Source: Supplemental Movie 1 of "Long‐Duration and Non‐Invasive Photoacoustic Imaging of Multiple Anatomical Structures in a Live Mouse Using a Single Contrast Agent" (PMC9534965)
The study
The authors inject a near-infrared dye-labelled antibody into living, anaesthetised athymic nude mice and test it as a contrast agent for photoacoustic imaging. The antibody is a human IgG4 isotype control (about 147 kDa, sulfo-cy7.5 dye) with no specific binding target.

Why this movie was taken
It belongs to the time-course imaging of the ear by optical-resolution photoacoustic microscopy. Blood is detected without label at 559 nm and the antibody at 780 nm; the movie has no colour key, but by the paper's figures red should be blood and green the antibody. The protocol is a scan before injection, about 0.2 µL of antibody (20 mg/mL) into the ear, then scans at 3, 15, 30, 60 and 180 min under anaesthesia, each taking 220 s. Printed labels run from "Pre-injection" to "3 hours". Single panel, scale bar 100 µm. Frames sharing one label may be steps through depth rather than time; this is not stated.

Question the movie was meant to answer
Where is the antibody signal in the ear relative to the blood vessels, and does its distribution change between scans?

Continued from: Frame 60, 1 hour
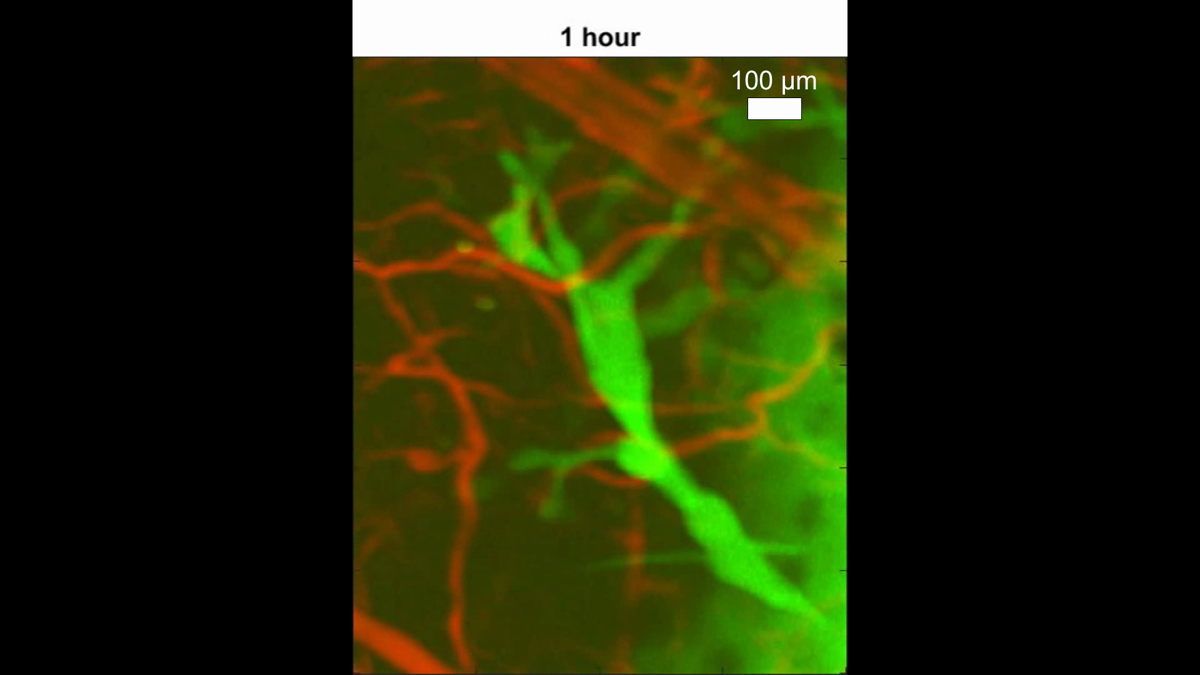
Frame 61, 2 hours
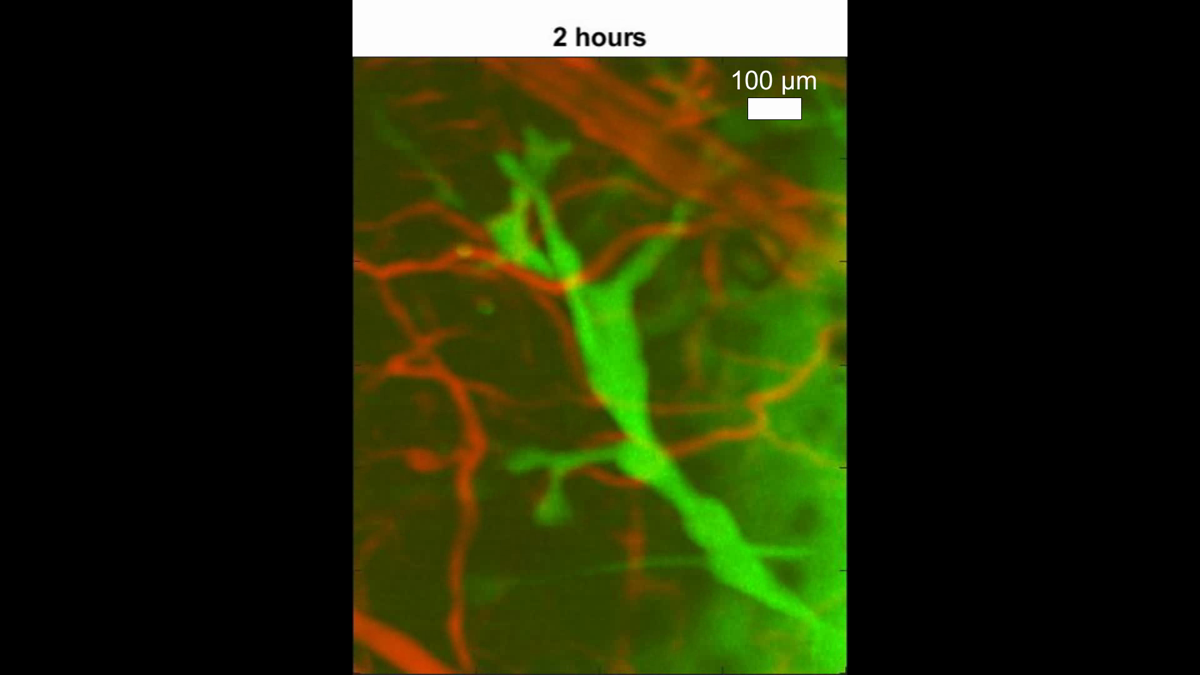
Antibody is still spreading into the finest lymphatics while the main channel probably begins to clear. The twigs beyond the fork and the midway side branch now fill well, and the branch's offshoot ends in a broadened tip about 60 µm wide. A strand farther from the depot, only a trace at 1 hour, now runs for roughly 200 µm but is unconnected to the fork in this view. Meanwhile the main channel's signal has weakened by about 10 to 16% with its calibre unchanged, so the lumen probably holds more dilute antibody rather than having constricted. Bleaching or lower laser energy alone would not strengthen the side branch in the same scan. Dilution by fresh lymph, outflow and exchange with side branches could all contribute.

On the depot side, a short curved segment has largely faded, so the redistribution remains local.

The thin straight line now reaches about 200 µm farther, ending in a faint patch. Stepwise lengthening of this kind supports a filling fine lymphatic, though a moved hair remains possible.

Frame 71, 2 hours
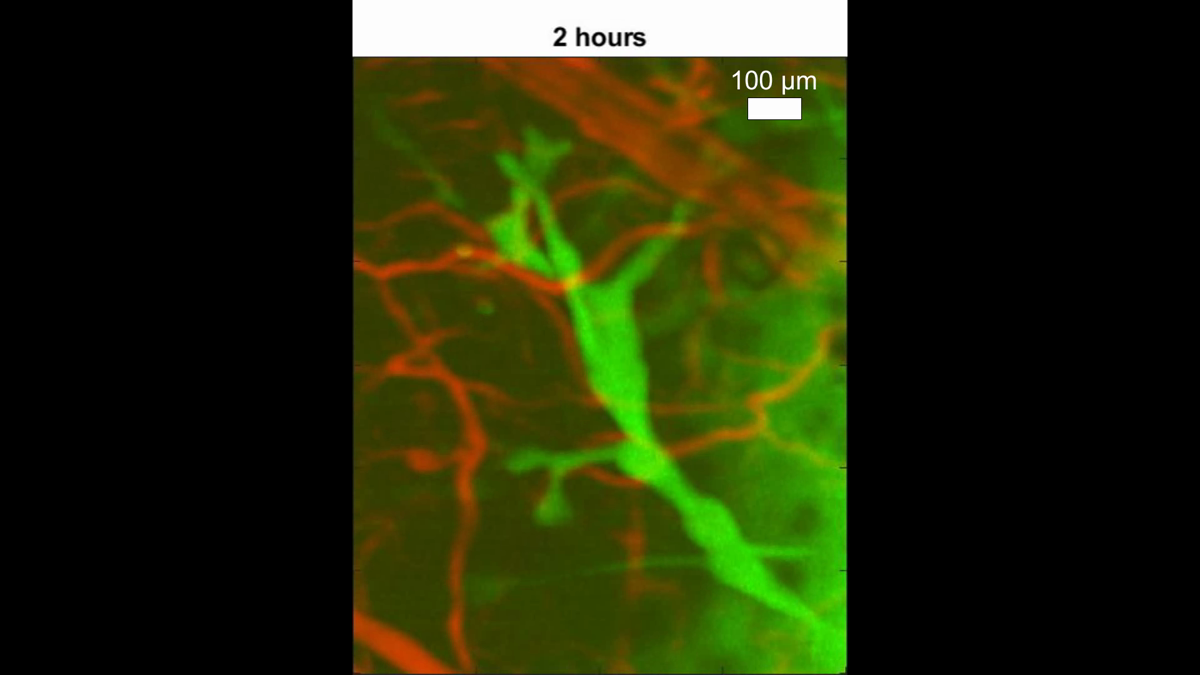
The antibody did not visibly move: the main channel, its branches, the depot and the blood vessels all hold their outlines. This is again most likely one scan held on display, so the clearance and branch filling I inferred rest on comparing scans, not on motion seen here.

The held view does suggest that the depot's antibody spreads only through accessible matrix. Rounded, antibody-poor patches about 50 to 85 µm across persist within or beside it after two hours, long enough for free IgG to diffuse across such gaps. Hair follicles or sebaceous glands, whose packed cells would exclude IgG, are plausible candidates.

The branch heading for the large blood vessels fades gradually before reaching them. Haemoglobin absorbs weakly at 780 nm, so blood shadowing is unlikely; diluted antibody or a descent out of focus fits better.

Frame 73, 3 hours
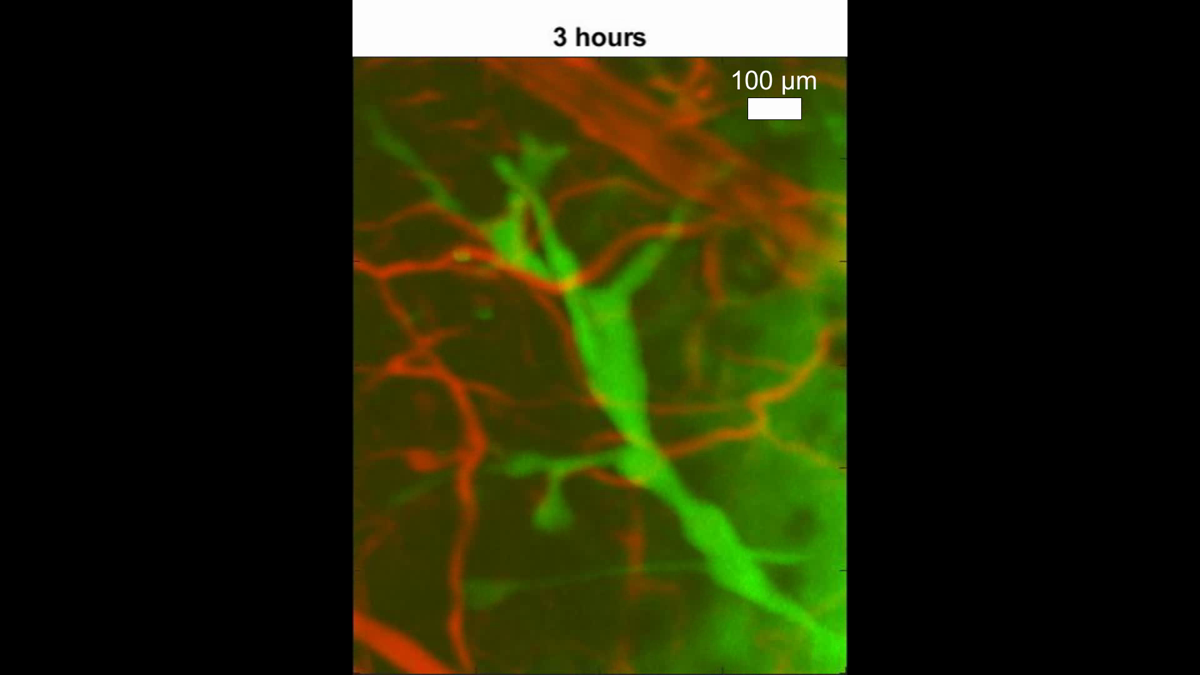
The lymphatic network is still filling its far branches as its main channel and depot become more dilute. The faint strand I called unconnected is about twice as strong and now joins the fork's near arm, so it probably belongs to the same network, with the gap earlier collapsed or too dilute to detect. The midway side branch has gained a faint continuation beyond the nearby blood vessel.

The main channel has dimmed by a further 10 to 15% along its upper part and bulge without narrowing, again favouring dilution over constriction, but hardly at its lower stretch beside the depot, as continued supply there would explain. Bleaching may contribute, but cannot explain the strengthening branches or this unevenness. As the depot fades, the channel's tapered end stands out farther into it, supporting a pre-existing lumen masked by surrounding antibody.

The thin straight line keeps its course while its end patch strengthens into a wedge, which further supports a filling lymphatic over a hair. Some antibody-poor patches have lost contrast while one remains clear, so my exclusion by follicles or glands may not apply to all. Distant blood vessels still show no clear antibody.

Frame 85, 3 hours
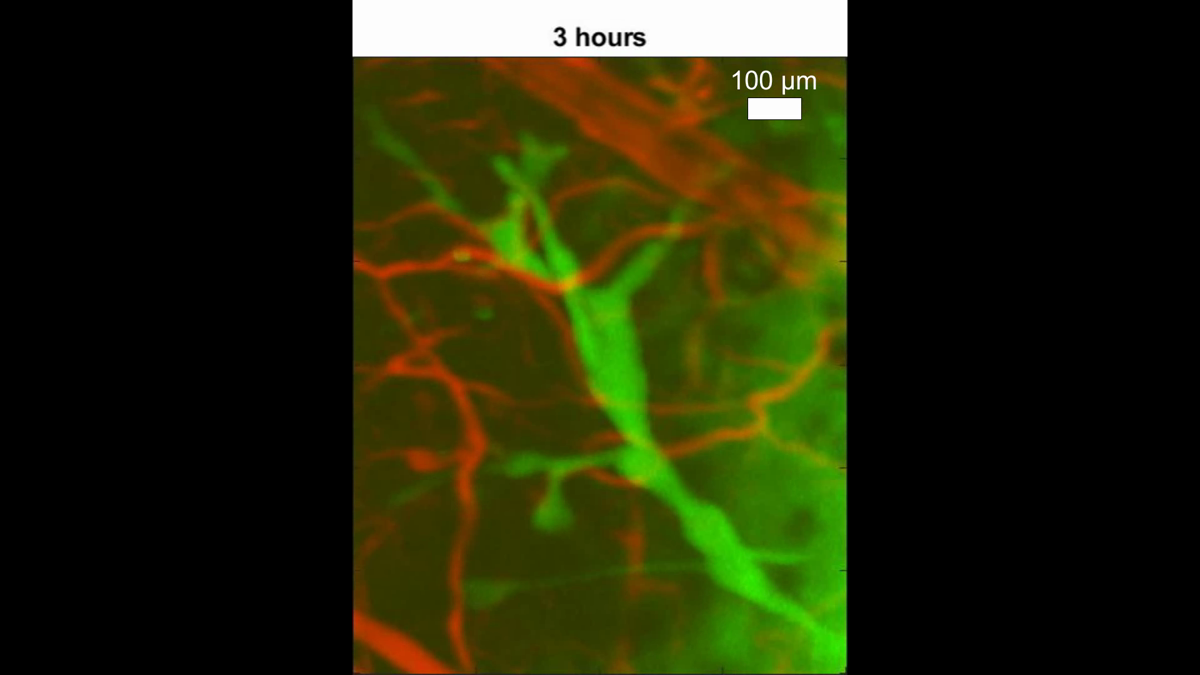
The antibody did not visibly move: the main channel, its branches, the thinning depot and the blood vessels all hold their outlines. This is again most likely one scan held on display, so it cannot show flow, pumping or valve action.

The held view does show that several antibody-filled branches end wider than the necks leading to them: the offshoot's tip, the lobed end beyond the fork and the wedge on the thin line. Initial lymphatics in other skin often begin as wide, blind sacs. If these are such sacs, antibody has probably backfilled them. Intraluminal valves are classically a feature of collectors, but in mouse back and forelimb skin many sit where capillaries meet pre-collectors [PMC12648505], which would hinder backfilling wherever the ear has them and they close. The wide ends could equally be junctions with vessels still too dilute to detect, as earlier "ends" proved to be.

Over three hours, then, antibody sits mainly in the depot and a probable lymphatic network, shifting between its branches, with no clear accumulation in distant blood vessels.

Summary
Lymphatics take up fluid and proteins too large to re-enter blood capillaries easily. Before injection, a small patch of ear, shown greatly magnified, held blood but no antibody. By 3 min, antibody filled a broad dermal depot and a sharply bounded, probably lymphatic channel, too far and too sharply for diffusion alone; injection pressure probably opened the matrix and drove it in. At 15 and 30 min, antibody extended into a fork, a side branch and the ends of segments crossing the large blood vessels, while a strand toward the depot emptied. By 1 hour those crossings had lost half to two-thirds of their signal as branches on the opposite side filled. At 2 and 3 hours, a side branch, a thin line and a distant strand strengthened while the main channel dimmed without narrowing and the depot faded. Dilution and outflow probably contributed; bleaching may have too. Local pressure, wall contraction or valves may have redirected lymph, but scans this far apart cannot show flow, its direction or pumping.

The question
The movie answers the question clearly for position and change, but only partly for mechanism. The antibody lies mainly in the dermal depot and a branching network that crosses the blood vessels on its own course; blood vessels away from the depot show no clear antibody (3 min to 3 hours). Its distribution does change: compare 3 min with 30 min for the filled fork and lost strand, and 30 min with 2 and 3 hours for the faded crossings and new branches. Two limits matter. The pre-injection view is a roughly sixfold enlargement of a patch beside the channel, so its scale bar misleads and the rest of the field has no baseline. The blood picture stays fixed to within a micrometre while the antibody image drifts by about 10 to 30 µm, so it is almost certainly one scan reused as a map; it cannot report vessel calibre or blood flow, and fine overlap is uncertain. Frames sharing a label show no change, so they are probably held scans. Lymphatic identity rests on shape and blood-poor contents, without a marker. Mixed signal at crossings probably reflects overlap in depth.

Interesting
First, neighbouring segments emptied and filled at different times. Lymph may be rerouted by valves or local pressure. I am fairly sure of the redistribution, but unsure of the cause. Fast repeated scans of one segment, with and without a blocker of lymphatic contraction, would test it.

Second, several branches filled late and ended in wide tips, possibly blind initial lymphatics backfilled from a collector. Confidence is low, because earlier apparent ends proved connected. LYVE-1 and Prox1 staining of the same ear, or a Prox1 reporter mouse, would decide.

Third, rounded antibody-poor patches, about 50 to 85 µm across, persisted in the depot at 2 hours, and one stayed clear at 3 hours. Follicles or glands may exclude IgG; confidence is low to moderate. Matched histology and a small dye tracer would test this.

